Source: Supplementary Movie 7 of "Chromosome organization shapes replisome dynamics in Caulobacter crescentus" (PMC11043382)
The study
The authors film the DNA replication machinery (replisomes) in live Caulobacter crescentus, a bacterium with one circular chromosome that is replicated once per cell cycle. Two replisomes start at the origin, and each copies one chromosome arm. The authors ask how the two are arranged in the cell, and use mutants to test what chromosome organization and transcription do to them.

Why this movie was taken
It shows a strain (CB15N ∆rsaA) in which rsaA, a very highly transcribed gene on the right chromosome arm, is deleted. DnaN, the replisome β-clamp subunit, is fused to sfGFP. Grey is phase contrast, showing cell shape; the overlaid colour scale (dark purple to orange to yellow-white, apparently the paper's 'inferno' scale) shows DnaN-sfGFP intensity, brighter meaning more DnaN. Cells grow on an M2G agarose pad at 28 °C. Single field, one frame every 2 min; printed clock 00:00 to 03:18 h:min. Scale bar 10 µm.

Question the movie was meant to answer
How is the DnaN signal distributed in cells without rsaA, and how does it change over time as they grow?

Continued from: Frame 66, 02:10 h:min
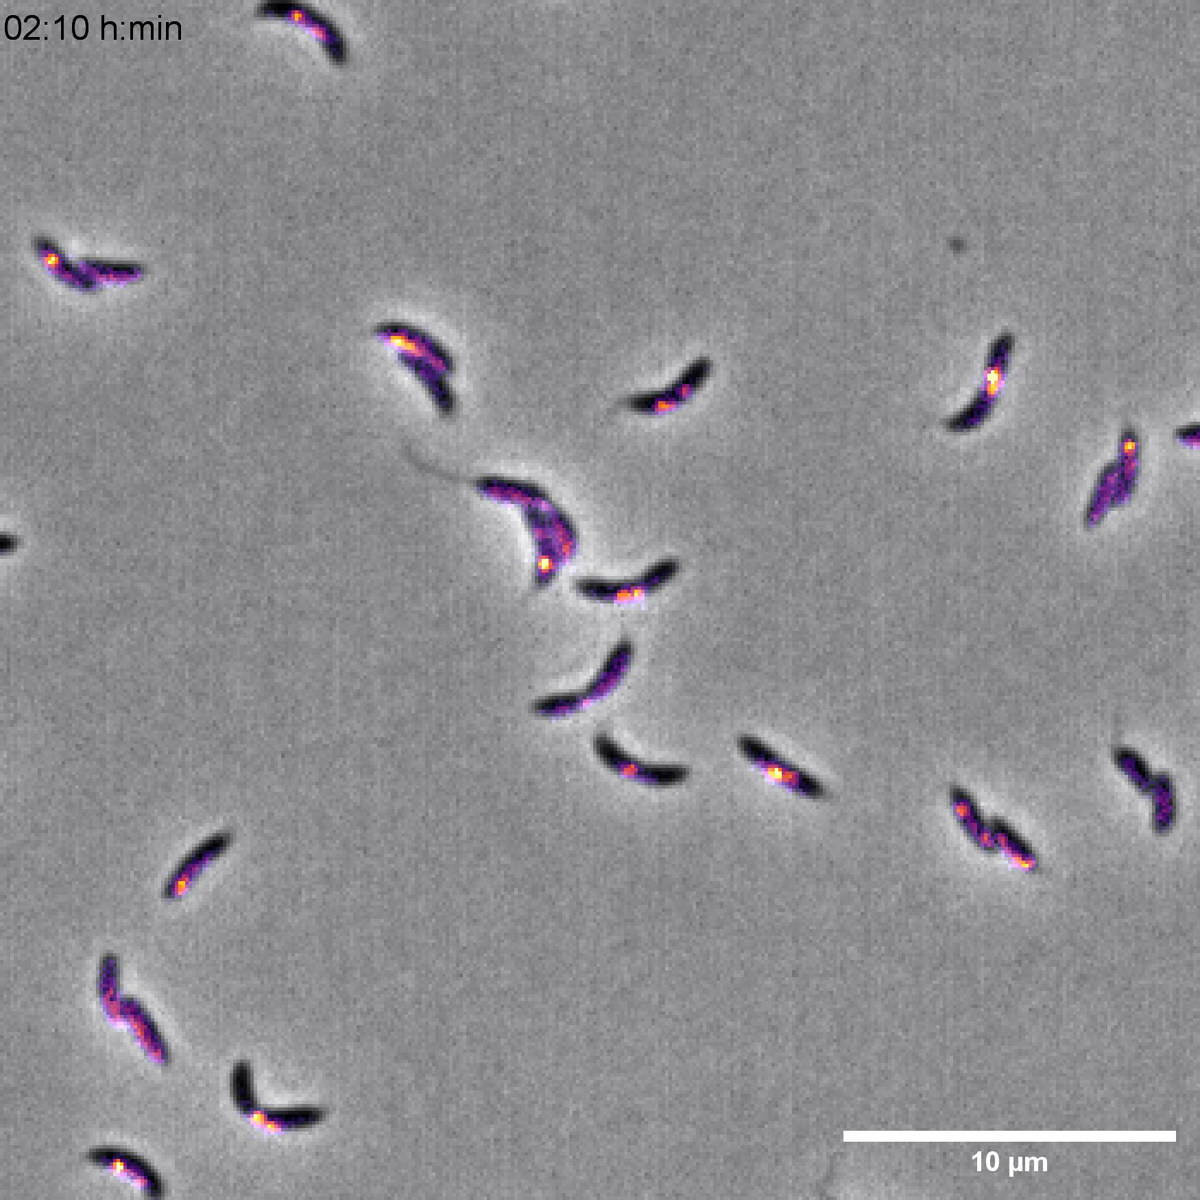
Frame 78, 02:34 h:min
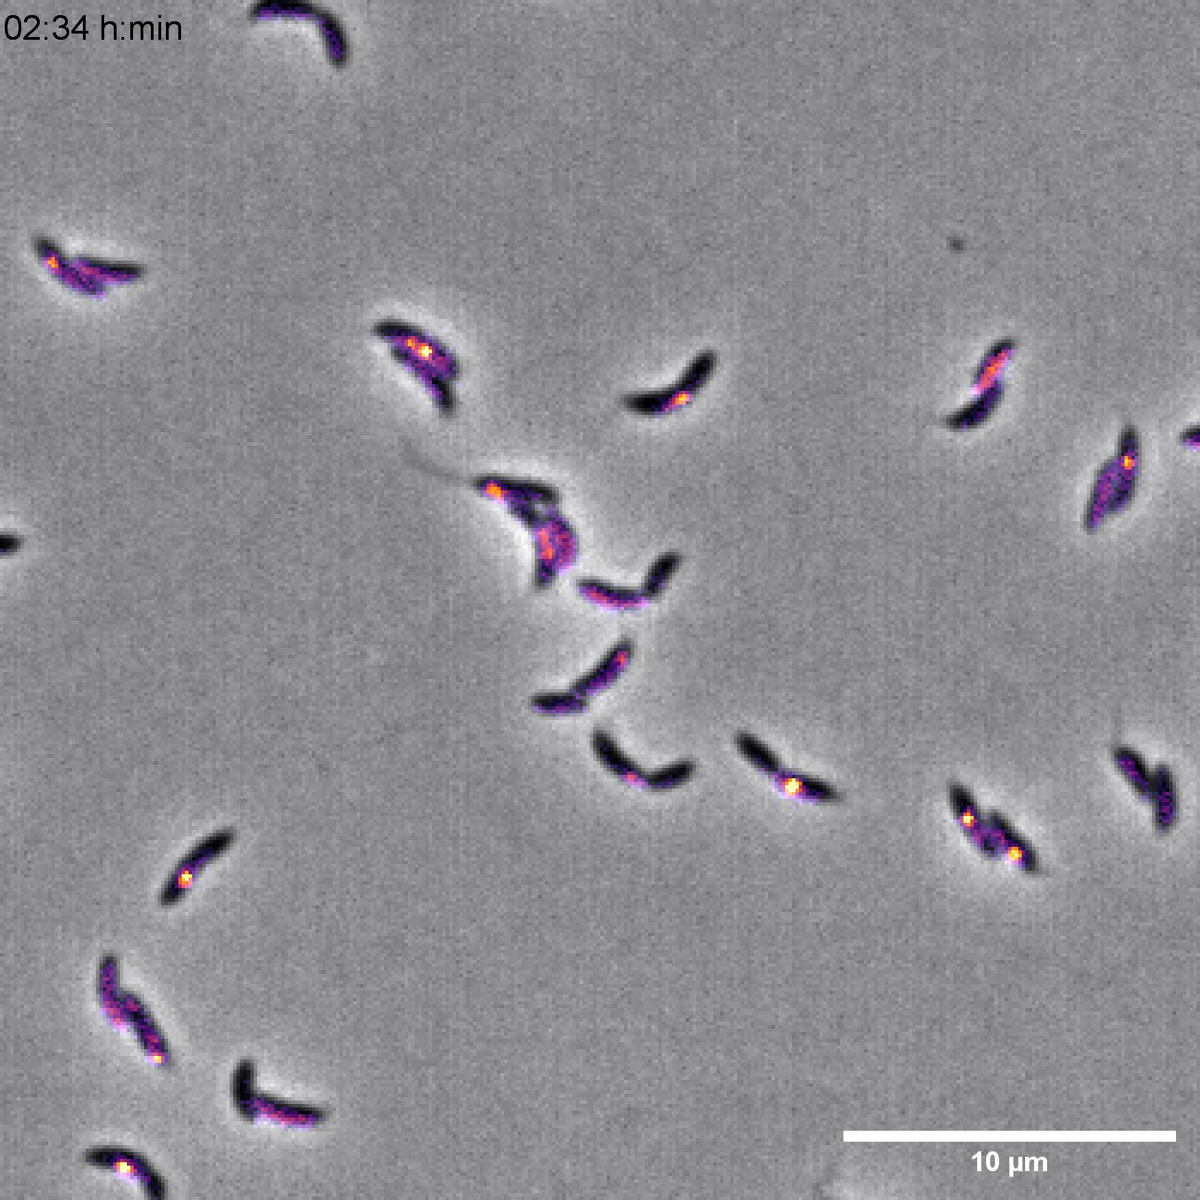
Three cells release their clamps into one daughter only, so their compartments had probably sealed before the replisomes disassembled. The cell just beside the stalked cell merges two foci into one bright focus at its constriction by 02:14, then loses it between 02:26 and 02:28. The sharply bent cell and one on the far side lose theirs between 02:18 and 02:20. In each, the last focus sits at the constriction, at the edge of the half that then fills with DnaN, while the other half stays dark: a six- to sevenfold difference, as in the curved cell earlier. The last replisomes are therefore probably trapped on one side as the septum closes. In a fourth cell, two foci draw into one by 02:30 that lies to one side of the constriction by 02:34, but its clamps are not yet released. The upper-edge cell instead dims evenly in both halves.

The stalked compartment reloads clamps at its stalked pole by 02:20–02:22, 26–28 min after its apparent termination, while its likely swarmer daughter's focus moves inward and then stretches out. The small stalked cell's pair also restarts: one daughter forms a focus at 02:20 and its sister stays diffuse. In the pair where both sisters restarted, each still holds its focus and moves it inward.

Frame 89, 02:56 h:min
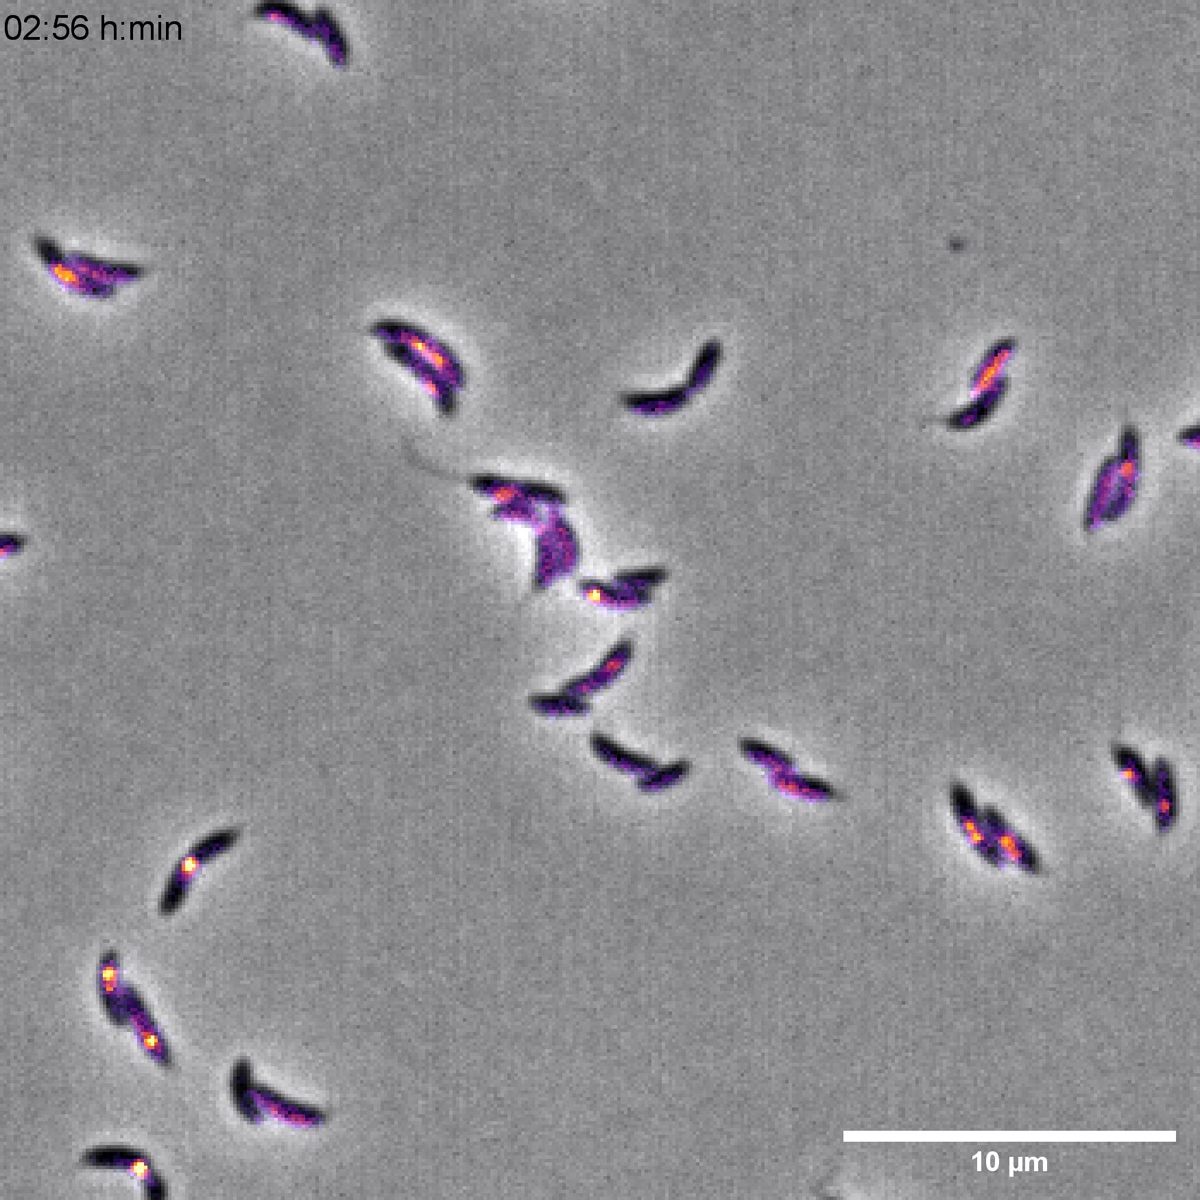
Three cells finish copying and share their clamps between both halves. The cell whose focus sat on one side of its constriction loses it by 02:36, and its sharply curved neighbour dims at the same time; another loses its near-midcell focus between 02:50 and 02:52. Their halves differ only about 1.2- to 1.5-fold, far less than in the cells that filled one daughter, so their compartments were probably still open at release. A focus lying off the constriction is thus not enough to confine clamps. The stalked cell's likely swarmer daughter also loses its focus between 02:54 and 02:56, nearly 90 min after its weak start.

Separation and reinitiation follow. Beside the stalked cell, the sisters swing alongside each other by 02:40, and the DnaN-rich one forms a bright focus near its outer pole by 02:56. One daughter of the cell below loads clamps near its outer pole from 02:34–02:36. In the lower-left pair, the lagging sister loads clamps at its outer pole by 02:44–02:48. The small stalked cell's second daughter gains a focus at 02:46 that steadies by 02:56. Even the curved cell's DnaN-poor daughter gathers its little DnaN into a faint focus by 02:40–02:44.

In two older replicating cells, DnaN shifts toward midcell; the lower one resolves into two foci near 02:48 and re-merges by 02:54, so replisome spacing stays dynamic without rsaA.

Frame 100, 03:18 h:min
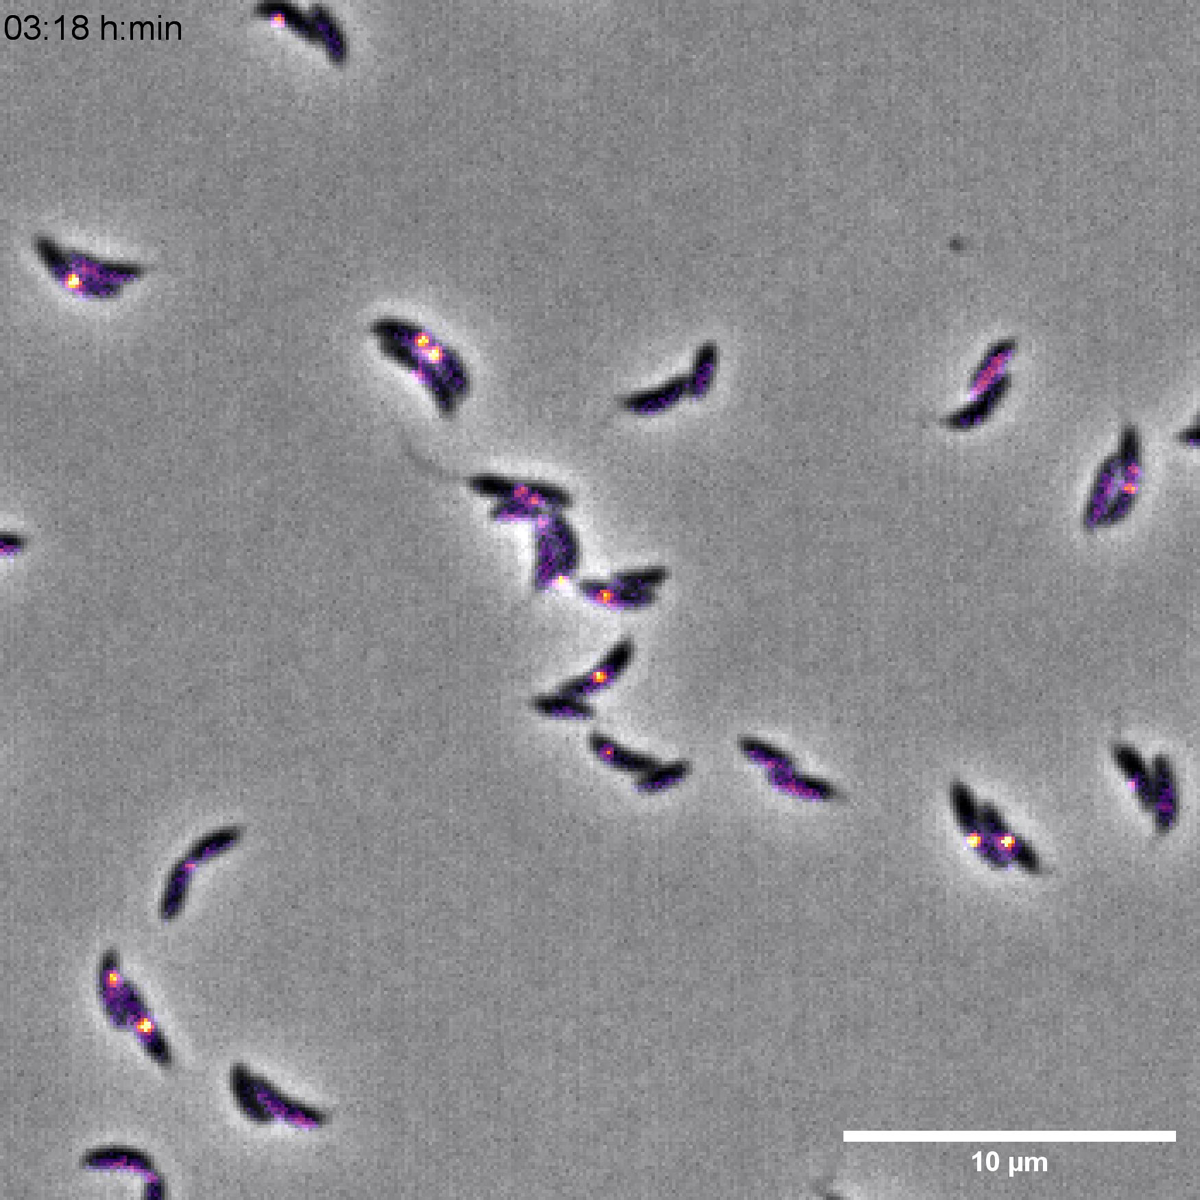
Late forks finish while newborn daughters start again. The bottom-edge cell loses its focus by 03:00, and the curved cell above the lower-left pair loses its own between 03:08 and 03:10. Its clamps spread into both halves, probably at termination before the compartments seal.

Reinitiation is again unequal. The upper-edge pair and the pair near the centre each hold DnaN near one outer pole, the latter from 02:58, while the sister stays diffuse; both foci vary in brightness but persist to 03:18, so these starts are probably real. Below the stalked cell, its likely swarmer daughter loads clamps at its far pole from 03:08–03:12, soon after losing its previous focus. In the lower-left pair, the sister that loaded first splits its focus in two at 03:02–03:08, re-merges it and moves it inward, while the later one stays close to its pole.

Replisomes continue to rearrange. Just above the stalked cell, a stretched signal tightens, then resolves into two foci by 03:18, while two sisters farther right compact theirs into single bright spots. Across this movie, cells without rsaA show replisomes that separate and rejoin as they generally move toward midcell; whether spacing differs from wild type needs a matched comparison.

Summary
Each Caulobacter cell copies its chromosome with two replisomes that start at the origin. DnaN clamps concentrate into foci while they work and spread through the cytoplasm when it stops. The population was asynchronous: at 00:00 many short cells had diffuse DnaN, while others held one or two foci. The stalked cell and two shorter cells loaded clamps near a pole by 00:12, and a run of former swarmers followed between 00:52 and 01:14. Foci formed mostly off-centre or near a pole, a few near midcell, and then generally moved toward midcell, sometimes splitting and rejoining within minutes (01:32–01:40). Midcell foci then disappeared, probably at termination, releasing clamps into both halves (01:26–01:28) or mainly one (02:18–02:28). In the twelve rounds seen from start to finish, foci lasted about 78–102 min; the stalked compartment took about 100 min and reloaded clamps 26–28 min later. Sisters usually restarted unequally, one near its outer pole while the other stayed diffuse, as expected if CtrA is cleared first from the stalked compartment, but one pair restarted only about 4 min apart (01:44–01:48). By 03:18 second rounds were under way in several daughters.

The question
Partly answered. In cells without rsaA, DnaN alternates between diffuse signal and one or two foci. Foci usually appear off-centre or near a pole (stalked compartment by 00:12; several cells by 01:44), travel toward midcell and vanish before daughters separate (midcell focus at 00:00 and one-sided diffuse DnaN by 00:52 in the curved cell; both halves diffuse in two pairs at 01:44). Two foci are resolved only intermittently, as at 03:18 just above the stalked cell. The movie cannot show whether losing rsaA changes replisome spacing: it has no wild type, both arms carry the same label, and close replisomes merge optically. A focus also marks clamps left on DNA, which in E. coli take about 3 min to unload (PMC4284645), so its loss may slightly trail termination. Bleaching may also contribute to gradual dimming.

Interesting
First, some daughters inherit little DnaN: the curved cell's poor half stays dark at 00:52, and three more cells divide unequally by 02:34, each with about a six- to sevenfold difference, whereas other cells share clamps within about 1.5-fold. Termination and compartment sealing may occur in variable order. Clamp shortage may delay the next round without preventing it: the curved cell's poor daughter formed a faint focus by 02:40–02:44, about an hour after its sister. The asymmetry is clear; its cause and effect are not. Photobleaching one half would test sealing, and inherited DnaN could be compared with initiation time.

Second, restart lag between sisters varies: the stalked cell's likely swarmer daughter gained a weak focus at 01:28, nearly 80 min after its sibling, whereas both members of another pair had foci by 01:48, some 4 min apart. CtrA clearance or DnaA level may vary. I am moderately sure; reporters for CtrA and the origin, in many pairs, would test this.

Third, two cells formed their first focus near midcell (00:52 and 00:54) and then moved it about 0.9 µm toward one end by 01:10, before it returned toward midcell. Counted from the first focus, both rounds last about 86 min, within the range of the other cells, so these are probably real starts, perhaps from origins lying away from the pole. An aborted start or chance clustering remains possible. Confidence is moderate; imaging DnaN with an origin marker and a second replisome subunit would help.

